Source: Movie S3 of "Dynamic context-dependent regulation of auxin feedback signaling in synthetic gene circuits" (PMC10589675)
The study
The authors rebuild a plant auxin feedback circuit in budding yeast (Saccharomyces cerevisiae) and film it in microfluidic devices with switchable media, varying gene expression, repressor degradation and activator binding to DNA.

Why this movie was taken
It shows the circuit with MPsyn, an Arabidopsis MP (ARF5) activator whose DNA-binding domain is replaced by that of a salicylate-inhibited bacterial MarR-family factor. The repressor sBDL (BDL/IAA12 fused to an SSN6 repression domain) is degraded in response to auxin (IAA) through the TIR1 receptor. Here only the "+GE" condition is applied: galactose-driven MPsyn/TIR1 expression with auxin pulses (2-h cycles in the matching earlier experiment), without regulated DNA binding. Left: DIC image of a yeast population in the device. Right: fluorescence of the same field; red is constitutive mCherry, cyan is destabilised GFP (deGFP), the auxin-response reporter. Printed clock 0 to 2830 min, about 10 min per frame. No scale bar; traps are 500 × 500 µm, but how much is shown is not stated.

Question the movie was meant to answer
How does deGFP reporter signal behave over time and across the population under this condition?

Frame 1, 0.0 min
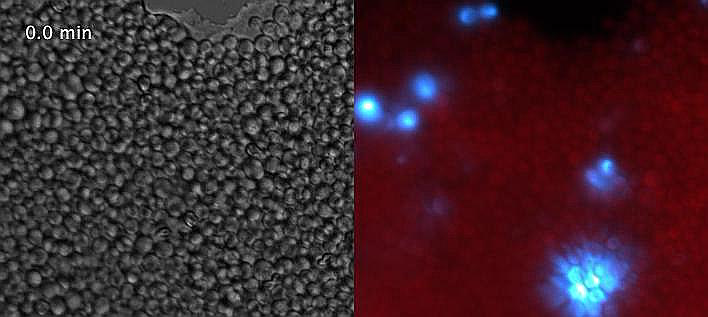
These budding yeast carry a transplanted plant auxin circuit. MPsyn, an ARF5 activator with a bacterial DNA-binding domain, sits on the reporter promoter, and sBDL binds it and holds transcription down through its SSN6 domain. When auxin enters, it joins TIR1 to sBDL, which is ubiquitinated and sent to the proteasome, so MPsyn is freed to drive deGFP. Because deGFP is quickly destroyed, its signal should follow recent promoter activity rather than accumulated history. Galactose sets the supply of MPsyn and TIR1. With no salicylate control of DNA binding here, the test is whether pulsed expression and repressor degradation alone can drive a coordinated response.

At the start, the trap is already packed with round and budding cells, leaving one open gap at the edge of the colony. Nearly all show constitutive mCherry but no clear deGFP, so the promoter is effectively off in most of them. A few single cells and small groups, one of about a dozen neighbours, are strongly on. Such a patch could be a lineage sharing an inherited on state, perhaps through low sBDL or high MPsyn, though one frame cannot show descent. Halos around these cells probably include scattered light, so dim neighbours need not be expressing.

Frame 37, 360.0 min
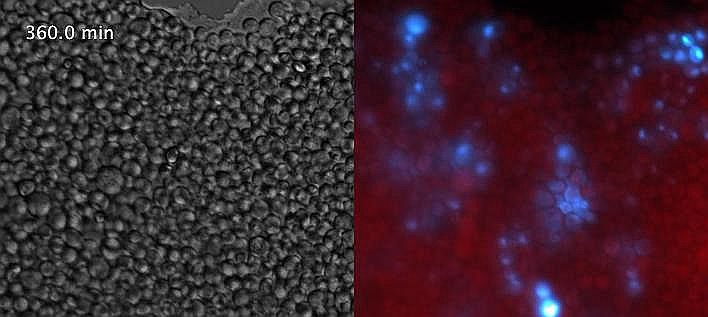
The reporter population rises, falls and rises again, but only a minority of cells takes part. Few cells express deGFP in the first hour. Many small foci then appear by 120–180 min, most dim by 300 min, and a wider scattering of weakly and strongly positive cells is present at 360 min. This roughly 3–4 h rhythm would fit periodic sBDL loss and recovery under 2-h auxin switching, although no input trace is shown. Most cells keep mCherry without clear deGFP, so they are alike in identity but not in response, perhaps differing in MPsyn, TIR1 or sBDL supply.

One bright pair stays on from 180 to 360 min, through the low phase, which suggests continued expression without repression or slow deGFP turnover. A patch of neighbours brightens together by 360 min, consistent with shared lineage.

Growth pushes cells away from the open gap, so the strong initial cluster left the field rather than switching off.

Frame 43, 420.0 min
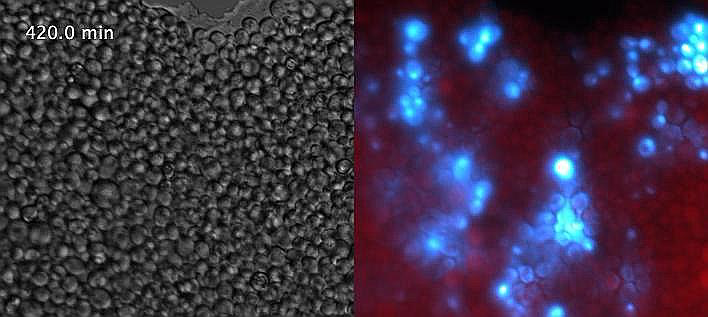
The responding yeast are in a strong induction phase: deGFP climbs steadily for the whole hour and has not levelled off, so synthesis still outpaces its rapid destruction. Widely separated groups brighten together, which points to a shared input reaching the whole trap, probably auxin-driven sBDL loss combined with galactose-driven MPsyn and TIR1, rather than a signal spreading from cell to cell.

The gain differs greatly between cells. One cell beside the central patch goes from moderate to among the brightest, while its patch brightens more unevenly and dim neighbours become visible. Most cells still show mCherry without clear deGFP, so the pulse mainly amplifies an already responsive minority, perhaps lineages with a favourable MPsyn-to-sBDL ratio. The persistent bright pair is largely carried out of view by growth, so its loss is not shutoff.

Because 360 min was mid-rise, the earlier 3–4 h rhythm was probably too short; the peaks are at least about 4 h apart.

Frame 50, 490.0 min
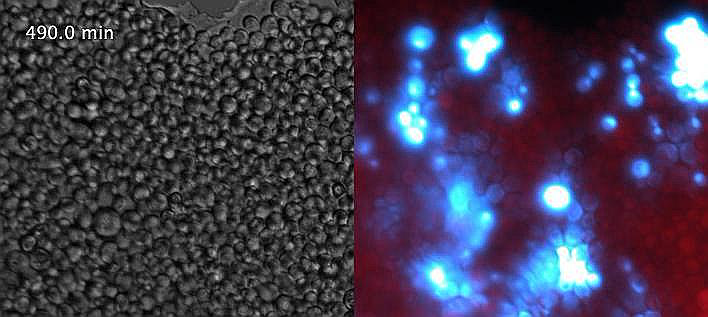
The responding yeast reach the crest of this induction and diverge: strong expressers climb further while several weak ones barely change. The cell above the central patch, the patch core, the trio or quartet near the gap and the edge cluster all brighten until the display saturates, so any plateau in them would be hidden; across the rest of the trap the dimmer signal levels off by about 470–480 min. Over the same hour a dim pair below the gap and an isolated weak cell stay nearly flat. A common auxin input is therefore read with very different gain, probably because cells differ in how much free MPsyn remains once sBDL falls.

Timing varies too: one cell below that dim pair goes from barely detectable to clearly positive only after about 460 min. Neighbours in the edge cluster rise together, which fits shared ancestry, yet most mCherry-positive cells remain without clear deGFP.

The rise began near 300 min, just before the 360 min view, so it lasted almost 3 h. deGFP is therefore not simply tracking a short auxin pulse; slow MPsyn/TIR1 build-up or GFP maturation may prolong the response, weakening my earlier 2-h sBDL-cycle explanation.

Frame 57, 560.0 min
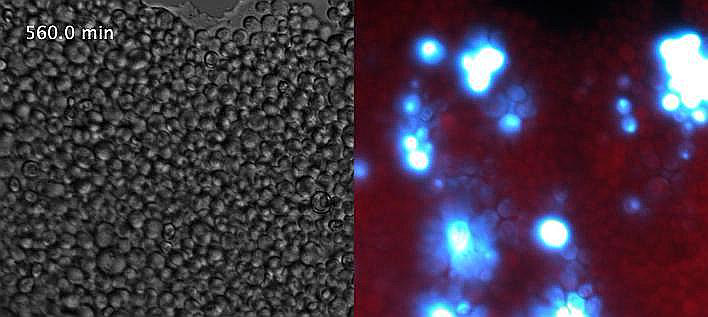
The responding yeast now split: weak expressers shut down while the strongest stay on. The dim pair below the gap and the single cell beneath it fade almost to nothing by 560 min, and the isolated weak cell farther down drops mainly after 520 min. These cells fade in place while neighbours keep mCherry, so promoter output has probably fallen below deGFP loss through degradation and growth dilution, as expected if sBDL recovers and recaptures MPsyn. Focus shifts in the crowded trap could add to the dimming.

The trio near the gap and the lone cell above the central patch remain saturated, and the trio's saturated area widens. Since weak cells can lose deGFP within about an hour, these probably keep synthesising it, perhaps because MPsyn outnumbers returning sBDL, though saturation could hide a modest decline. Within the diffuse patch, one core cell brightens late as a flanking cell dims, so timing differs even among neighbours. Growth carries the central patch toward the field's edge; its loss is not shutoff.

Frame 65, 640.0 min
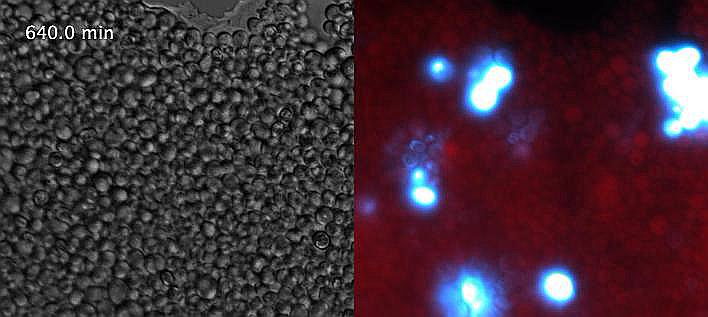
The shutdown now spreads from weak to moderate expressers, leaving a shrinking set of very bright cells. The moderate cell below the trio and the pair beside the edge cluster fade progressively from 560 min to near background by about 630–640 min, as does the upper cell of the left-hand column. All lie well inside the field and mCherry persists around them, so this is reporter loss, not departure. Low promoter output with continuing deGFP destruction would explain it, probably because sBDL is recapturing MPsyn.

Dim cells vanish first and brighter ones later, so a common shutoff decaying from different starting levels could explain part of the split I attributed to MPsyn excess. Indeed, one member of the trio drops out of saturation, leaving two saturated cells, and the smaller cell of the left-hand bright pair dims. The large lone cell above the lost lower groups barely changes, so it probably still makes deGFP. Growth has carried those lower groups out of view.

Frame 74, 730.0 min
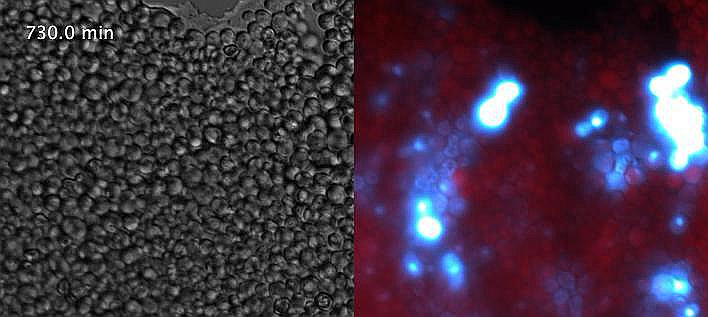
The yeast enter a new induction wave, and it recruits cells that were dark or nearly dark at 640 min. From about 660 min, deGFP rises in a pair and a loose group beside the edge cluster, then in cells below the left-hand bright pair and in a lower patch. All keep brightening to 730 min. Near-simultaneous onset in separated places again fits a shared input, probably auxin removing sBDL and freeing MPsyn. The previous wave began near 300 min, so onsets are about 6 h apart, which does not fit a simple 2-h rhythm.

Responses also run in opposite directions: the isolated cell beside the two saturated cells fades over the same period, and one small cell at the edge cluster's lower margin dims. Perhaps these cells have less MPsyn or TIR1, or more sBDL. My earlier idea of a fixed responsive minority now looks too strong, although some new responders may be returning cells. The two saturated cells and most of the edge cluster persist, whereas growth carries the lower diffuse patch and the lone bright cell out of view.

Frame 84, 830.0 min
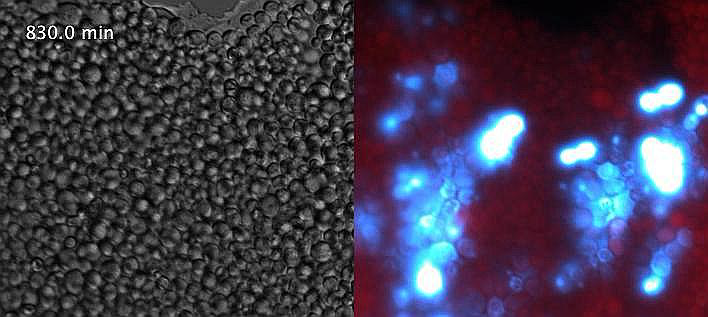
The new induction wave is still building at 830 min, about 170 min after it began, so deGFP synthesis continues to outpace its destruction. The pair above the loose group climbs into saturation by about 780 min, and the group brightens steadily. Weaker cells join later: a file below the edge cluster from about 750 min, cells below the loose group from about 780 min, and scattered cells near the colony's upper left. Staggered onset under a shared input could mean that cells take different times to deplete sBDL or accumulate MPsyn and TIR1.

Responsiveness appears cell-intrinsic and probably inherited. Responders form files elongated along the growth flow, as stretched lineages would, while mCherry-positive cells touching the loose group stay without clear deGFP, arguing against a spreading signal. The broad nonresponding sector between the files may have low MPsyn or TIR1, or a lost or silenced circuit component.

One cell at the edge cluster's lower margin fades from about 780 min, against the wave. The cluster's division into two parts looks like displacement by growth, and the lower patch leaves the field.

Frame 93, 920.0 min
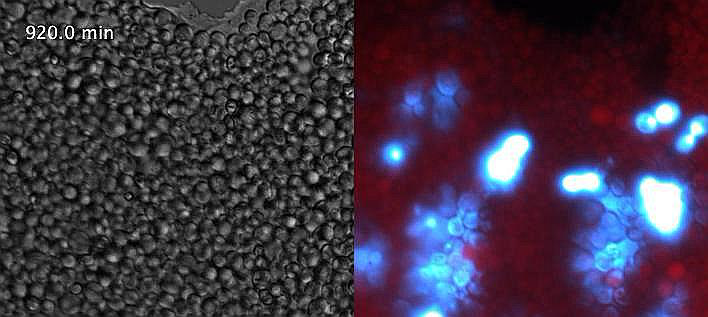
The new induction wave has peaked and is turning over: in most moderate responders, promoter output now falls below deGFP loss. The loose group beneath the saturated pair holds its signal until about 840–860 min and then dims steadily to 920 min, while still well inside the field. The left-hand file and the scattered cells near the colony's upper left fade over a similar period. Such a shared decline fits sBDL recovering and recapturing MPsyn, with dilution by growth adding to it. This wave crested near 840 min and the previous one near 480 min, so successive peaks are about 6 h apart, well beyond a simple 2-h cycle.

The decline is not universal. Two small cells at the field's edge brighten toward saturation, while one of the two saturated cells just above them drops out of it. The pair, the main edge cluster and the left-hand bright pair stay saturated, which could hide partial decline. The nonresponding sector stays dark, supporting heritable differences, whereas the lower files are mostly lost to growth, not shutoff.

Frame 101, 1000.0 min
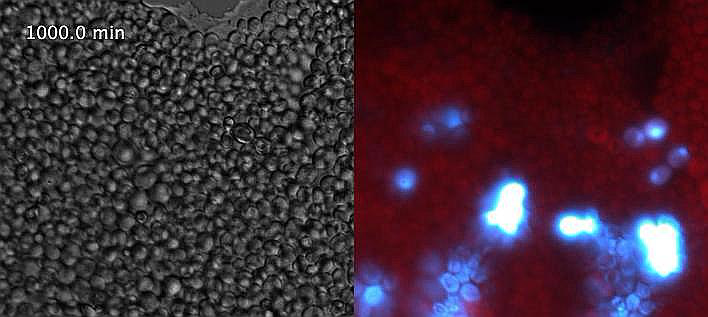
The shutdown now reaches bright cells that had resisted it. The two long-lived bright cells near the gap and the two small cells beside them leave saturation and fade, fastest after about 960 min, until only one of the four is still clearly bright at 1000 min. They dim well inside the field and within about an hour. That is probably too fast for growth dilution alone, so deGFP destruction must be outrunning a promoter that sBDL has likely recaptured. The long persistence of the first two was therefore delayed shutoff, not a permanent escape from repression.

The loose group and left-hand file keep dimming as growth carries them away. The saturated pair, edge cluster and left-hand bright group stay on. Given the turnover seen nearby, they probably still make deGFP, though saturation could hide partial decline. One cell at the lower left edge brightens after about 970 min, but focus could contribute. No new wave is evident yet.

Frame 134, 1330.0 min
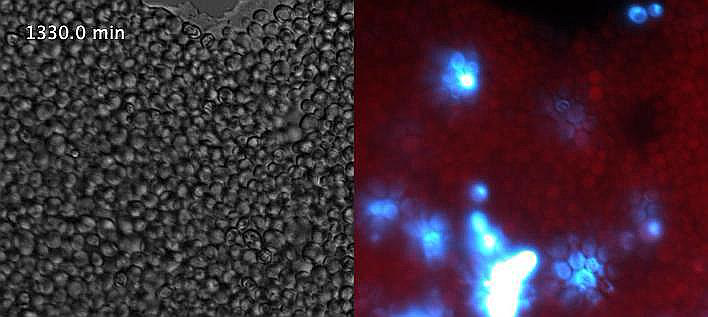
The yeast turn over and enter a third induction wave. By about 1030–1060 min the four cells near the gap are almost dark, and the edge cluster collapses from a bright core to a faint trace between about 1050 and 1090 min, just before growth removes it. It was therefore shutting down too, so my guess that it was still making deGFP was partly wrong.

From about 1050–1060 min faint foci appear across the trap and strengthen through 1220 min, consistent with a shared input removing sBDL again. The wave crests near 1250 min, about 7 h after the last, so the interval is longer than before. Timing then diverges: the weak group below the gap and scattered small cells are past their maximum by about 1220–1250 min and fade, while a compact group farther down keeps brightening to 1330 min. That group arises within the formerly dark sector, so its silence was not a permanent property of that place; incoming cells or altered MPsyn/sBDL balance could explain this.

Not every loss is shutoff. A large saturated cell on the left vanishes between 1270 and 1280 min while its small bright neighbour stays in place. That is too fast for deGFP turnover, so the cell probably lysed or was displaced.

The left-hand bright group never leaves saturation and appears to add responding neighbours, probably sustained MPsyn activity in related cells. The bright pair was on until growth carried it away.

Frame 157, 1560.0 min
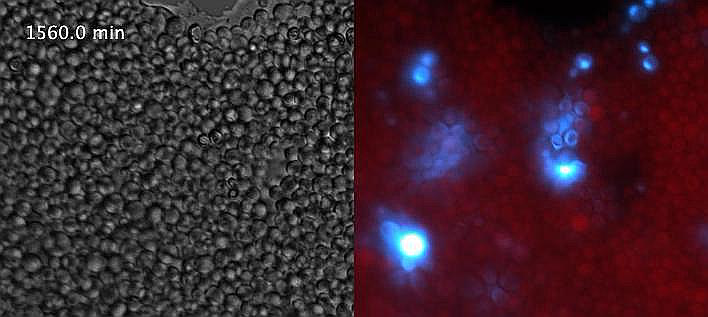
The yeast pass through another trough and begin a fourth induction wave. The pair near the gap fades in place between 1330 and about 1410 min, as does the weak group below it, so deGFP destruction outruns a promoter probably recaptured by sBDL. The lower bright groups, by contrast, are carried out by growth, some still strongly on.

Separated foci appear between about 1440 and 1480 min, near the gap, below it and at the left. All strengthen to 1560 min, one reaching saturation within about 80 min. Onset comes about 6.5 h after the third wave's, supporting a shared slow input, perhaps auxin combined with galactose supply of MPsyn/TIR1.

The group below the gap re-emerges beside the same strong mCherry cells, so it is probably the same lineage, able to shut off and respond again. The upper-left cluster does the opposite, persisting through the trough and then dimming as others rise. Such out-of-phase cells suggest that internal MPsyn/sBDL balance shifts timing. Most mCherry-positive cells remain dark.

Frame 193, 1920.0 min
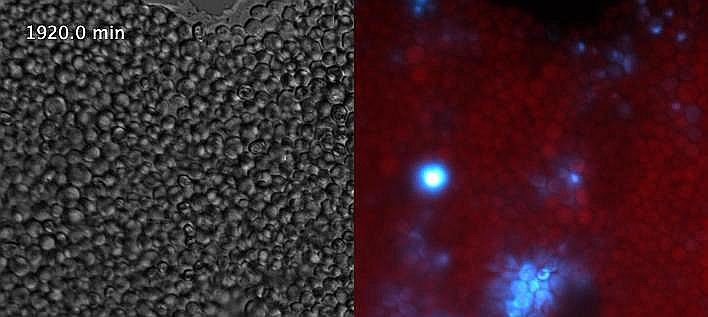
The yeast complete the fourth wave, pass a brief trough and begin a fifth. The group below the gap peaks near 1680 min and then eases, while the left-hand patch keeps climbing and saturates by 1800 min, about two hours later, so cells sharing an input still peak at different times. The pair near the gap stays bright until about 1770 min, then fades in place to almost nothing by 1860 min, so deGFP destruction outruns a promoter probably recaptured by sBDL. The patch and the bright cells below the group leave by growth, still on.

Neighbours also diverge: one left-hand cell stays saturated through the trough while its adjoining partner goes dark, which fits cell-to-cell differences in the MPsyn/sBDL balance and argues against purely local conditions.

Between about 1880 and 1920 min, weak foci appear near the gap, mid-trap and at the left, probably from renewed sBDL loss. This onset comes about 7 h after the previous one, and successive intervals have grown from about 6 h.

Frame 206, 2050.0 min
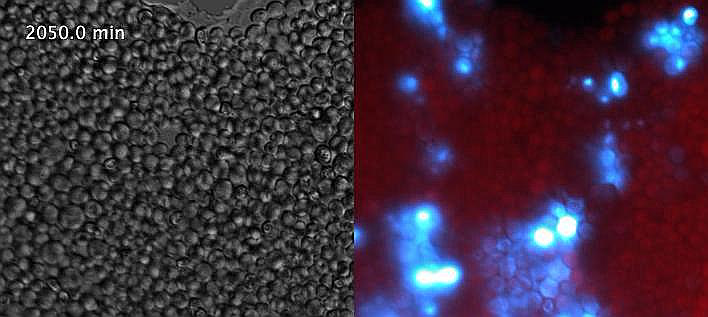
The fifth wave is now a strong, trap-wide induction, with deGFP synthesis outrunning destruction in every separated responding region. Weak foci near the gap, at the upper left and in mid-trap all brighten steadily from 1920 min and have not levelled off by 2050 min, again as a shared input removing sBDL would produce. A left-hand pair, barely visible at 1940 min, saturates within about 100 min. That speed would fit release of MPsyn already on the promoter, though new galactose-driven MPsyn could add to it.

Gain varies within one group. Two mid-trap cells saturate by about 2010 and 2030 min, while the many neighbours below them join from about 1980 min and stay much weaker; some glow around the brightest cells is probably scattered light. The left-hand cell that stayed on through the trough runs against the wave, its saturated core shrinking slightly, so its MPsyn/sBDL balance may be out of step. The lower group leaves by growth, still on, and large mCherry-positive sectors remain dark.

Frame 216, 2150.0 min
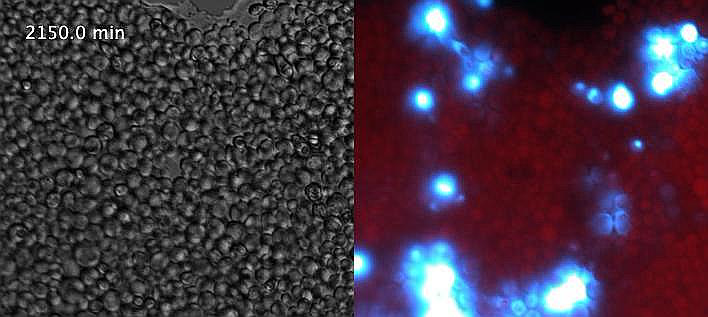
The fifth wave now splits the yeast by gain: strong expressers keep gaining deGFP while a moderate group has begun to shut down. The small left-hand cells, the main cell below the gap and the cluster to its right all reach or widen saturation by 2150 min. The isolated cell above the lower-left patch is most telling, weak until about 2100 min and then saturating within about 50 min. Synthesis in these cells still exceeds loss roughly four hours after the first foci appeared, so a single short auxin pulse is unlikely to explain the rise.

Meanwhile the file of cells below the gap holds its signal until about 2080 min, then dims in view, its upper members almost vanishing. Probably sBDL is recapturing a smaller MPsyn pool there, while others still have MPsyn in excess. A tiny cell just above switches on as the file fades, so timing remains cell-specific. The weak mid-trap neighbours mostly leave by growth, and the mCherry-positive sector between the groups stays dark.

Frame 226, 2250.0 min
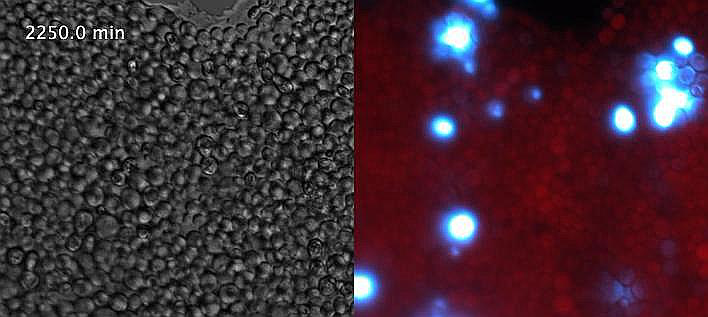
The fifth wave is now collapsing in moderate responders, while the strongest cells hold deGFP or still gain it. Below the upper-left bright cluster, the moderate group dims from about 2200 min until only two weak cells remain at 2250 min. The outer small cell beside the main cell below the gap fades gradually, and the tiny late responder above the fading file is gone by about 2220 min, so its response was brief; the file keeps sinking. These cells fade in view, so deGFP destruction is outrunning promoters probably recaptured by sBDL. The inner small cell dims first but then disappears between 2220 and 2230 min, a final step too abrupt for turnover alone, so movement or lysis may have contributed.

By contrast, the isolated left-hand cell enlarges its saturated core until at least 2230 min, while small neighbours touching it stay weak. Shared medium cannot easily explain that contrast; a cell-specific MPsyn excess or poor sBDL recovery could. The cluster near the gap and its bright neighbour also stay saturated, which could hide slow decline. Both large lower patches leave by growth, still on. No new trap-wide onset is evident.

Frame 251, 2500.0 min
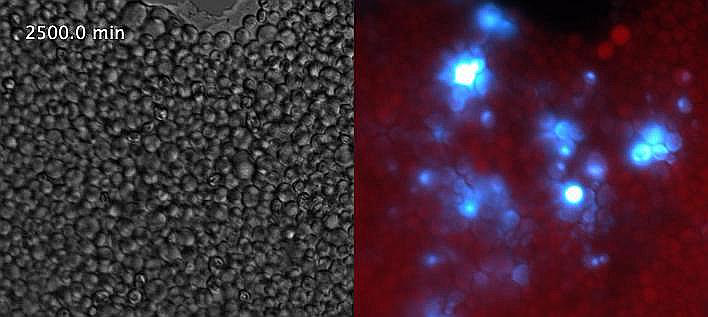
The fifth wave finally shuts off in its strongest cells, and a sixth begins before they have gone dark. The cluster below the gap to the right leaves saturation cell by cell: its upper member fades from about 2290 min and is nearly gone by 2460 min, its lower pair desaturates only near 2500 min, and the adjoining lone cell sinks to a faint signal. A lone cell below the upper-left cluster, saturated at 2250 min, also dims steadily to a trace by about 2410 min. This supports delayed shutoff, probably by sBDL recapturing MPsyn. The large left-hand cell instead leaves by growth, still saturated.

From about 2370–2380 min, foci appear beside the fading cluster, then across mid-trap and lower left, many in a sector previously showing only mCherry. One small cell goes from barely detectable to saturated in about 80 min. The upper-left cluster shrinks until about 2420 min, then brightens again.

Some cells therefore fade while close neighbours induce, so a shared auxin input cannot alone set response; MPsyn/TIR1 supply or sBDL recovery probably differs. This onset comes about 8 h after the last, the longest interval yet.

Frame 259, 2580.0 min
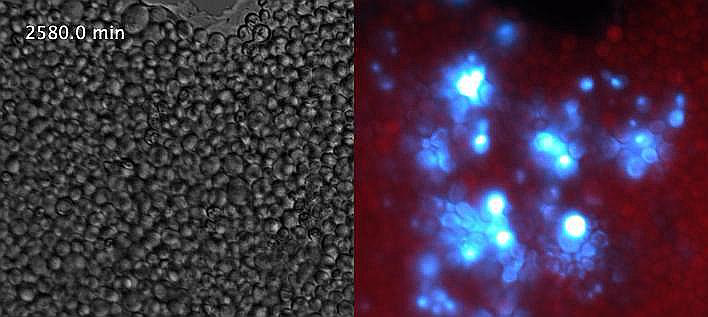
The sixth wave is now a trap-wide induction, with deGFP synthesis outrunning destruction in most responding regions and no sign of levelling off by 2580 min. In the lower-left patch, two initially weak cells saturate by about 2570 min and overtake the cell that led at 2500 min, which gains little. An early start therefore does not predict final output; the overtaking cells may have more MPsyn to release once sBDL falls. The mid-trap pair and the small cell below the upper-left cluster also reach saturation, while many neighbours around the lower patches join only weakly.

New small foci appear from about 2540–2550 min near the gap and at the far upper left, too scattered for a signal spreading from one source. Against the wave, the right-hand cluster's formerly bright cells keep fading, as does the cell beside the gap, so probable sBDL recapture persists there while their neighbours induce. The mCherry-positive territory farther right stays largely dark.

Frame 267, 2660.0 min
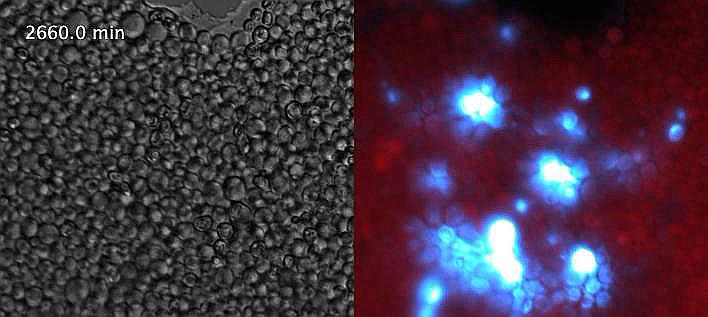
The sixth wave splits by gain: high-output yeast keep accumulating deGFP while several weaker or later groups turn over. The two lower-left cells widen their saturated area until they merge by about 2610 min, and the mid-trap group and the cell at the lower-left edge also climb, so synthesis there still exceeds loss. A tiny cell between these groups rises steadily from near background, a late start within the same wave. By contrast, two of the recent foci near the gap fade by about 2650 min, and the right-hand cluster is almost dark. sBDL is probably recapturing a smaller MPsyn pool in these cells.

Two other losses are abrupt. The moderate left-hand group loses its upper members between 2640 and 2650 min, and the bright pair below the upper-left cluster, still strong at 2650 min, is gone at 2660 min while its neighbours stay in place. Ten minutes is too short for deGFP turnover, so these cells probably lysed or were displaced, rather than shutting off.

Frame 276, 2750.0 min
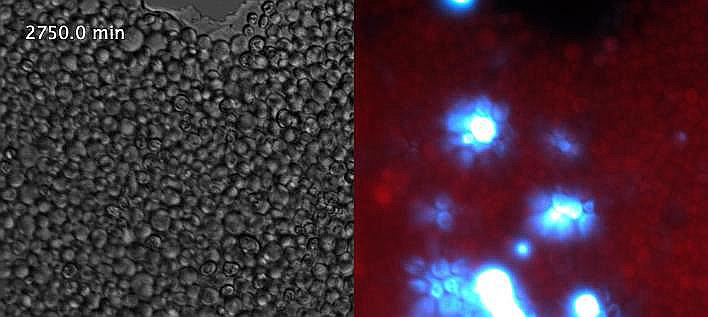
The sixth wave has turned over across most of the trap: deGFP destruction now outruns synthesis, first in weak cells and then in brighter groups. The foci nearest the gap vanish by about 2700–2720 min, the pair far to the right fades to a trace by 2750 min, and the left-hand group and the pair below the gap sink steadily. The mid-trap group follows, its solid saturated core breaking into separate, less bright cells by about 2740 min. Most of these cells dim well inside the field, so sBDL is probably recapturing MPsyn.

Cells in contact still differ. In the upper-left cluster one cell stays saturated while its neighbours dim, and the two merged lower cells remain saturated as growth carries them out. The tiny cell above them holds its signal, so its late response outlasts the general decline. A bright cell strengthens at the field's edge beside the gap, but growth may simply be bringing it into view. No new trap-wide onset is evident.

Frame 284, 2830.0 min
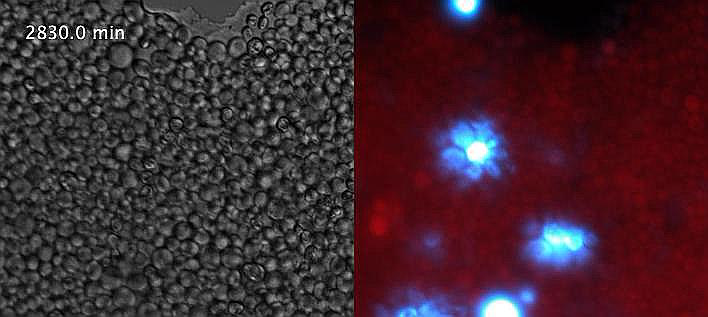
The sixth wave is still decaying at the end of the movie, with deGFP destruction outrunning synthesis in most responders and no new onset by 2830 min, about 450 min after this wave began. The faint pair far to the right is gone by about 2780 min. The pair below the gap and the left-hand group sink to a trace in place, probably because sBDL has recaptured MPsyn. The mid-trap group loses saturation more slowly, and the tiny late responder, which I said was holding its signal, now dims as well.

The upper-left cluster keeps one saturated cell, though its core shrinks. The petal-like signal around it may partly be light scattered through neighbours. The large lower cells leave by growth, still on, while the cell beside the gap stays saturated as it moves into view.

Overall, expression and auxin control alone give waves whose onset is shared across the trap, with intervals that lengthen from about 6 to 8 h. Within each wave only a minority of yeast respond clearly, and gain and shutoff differ from cell to cell, probably reflecting unequal MPsyn, TIR1 and sBDL levels.

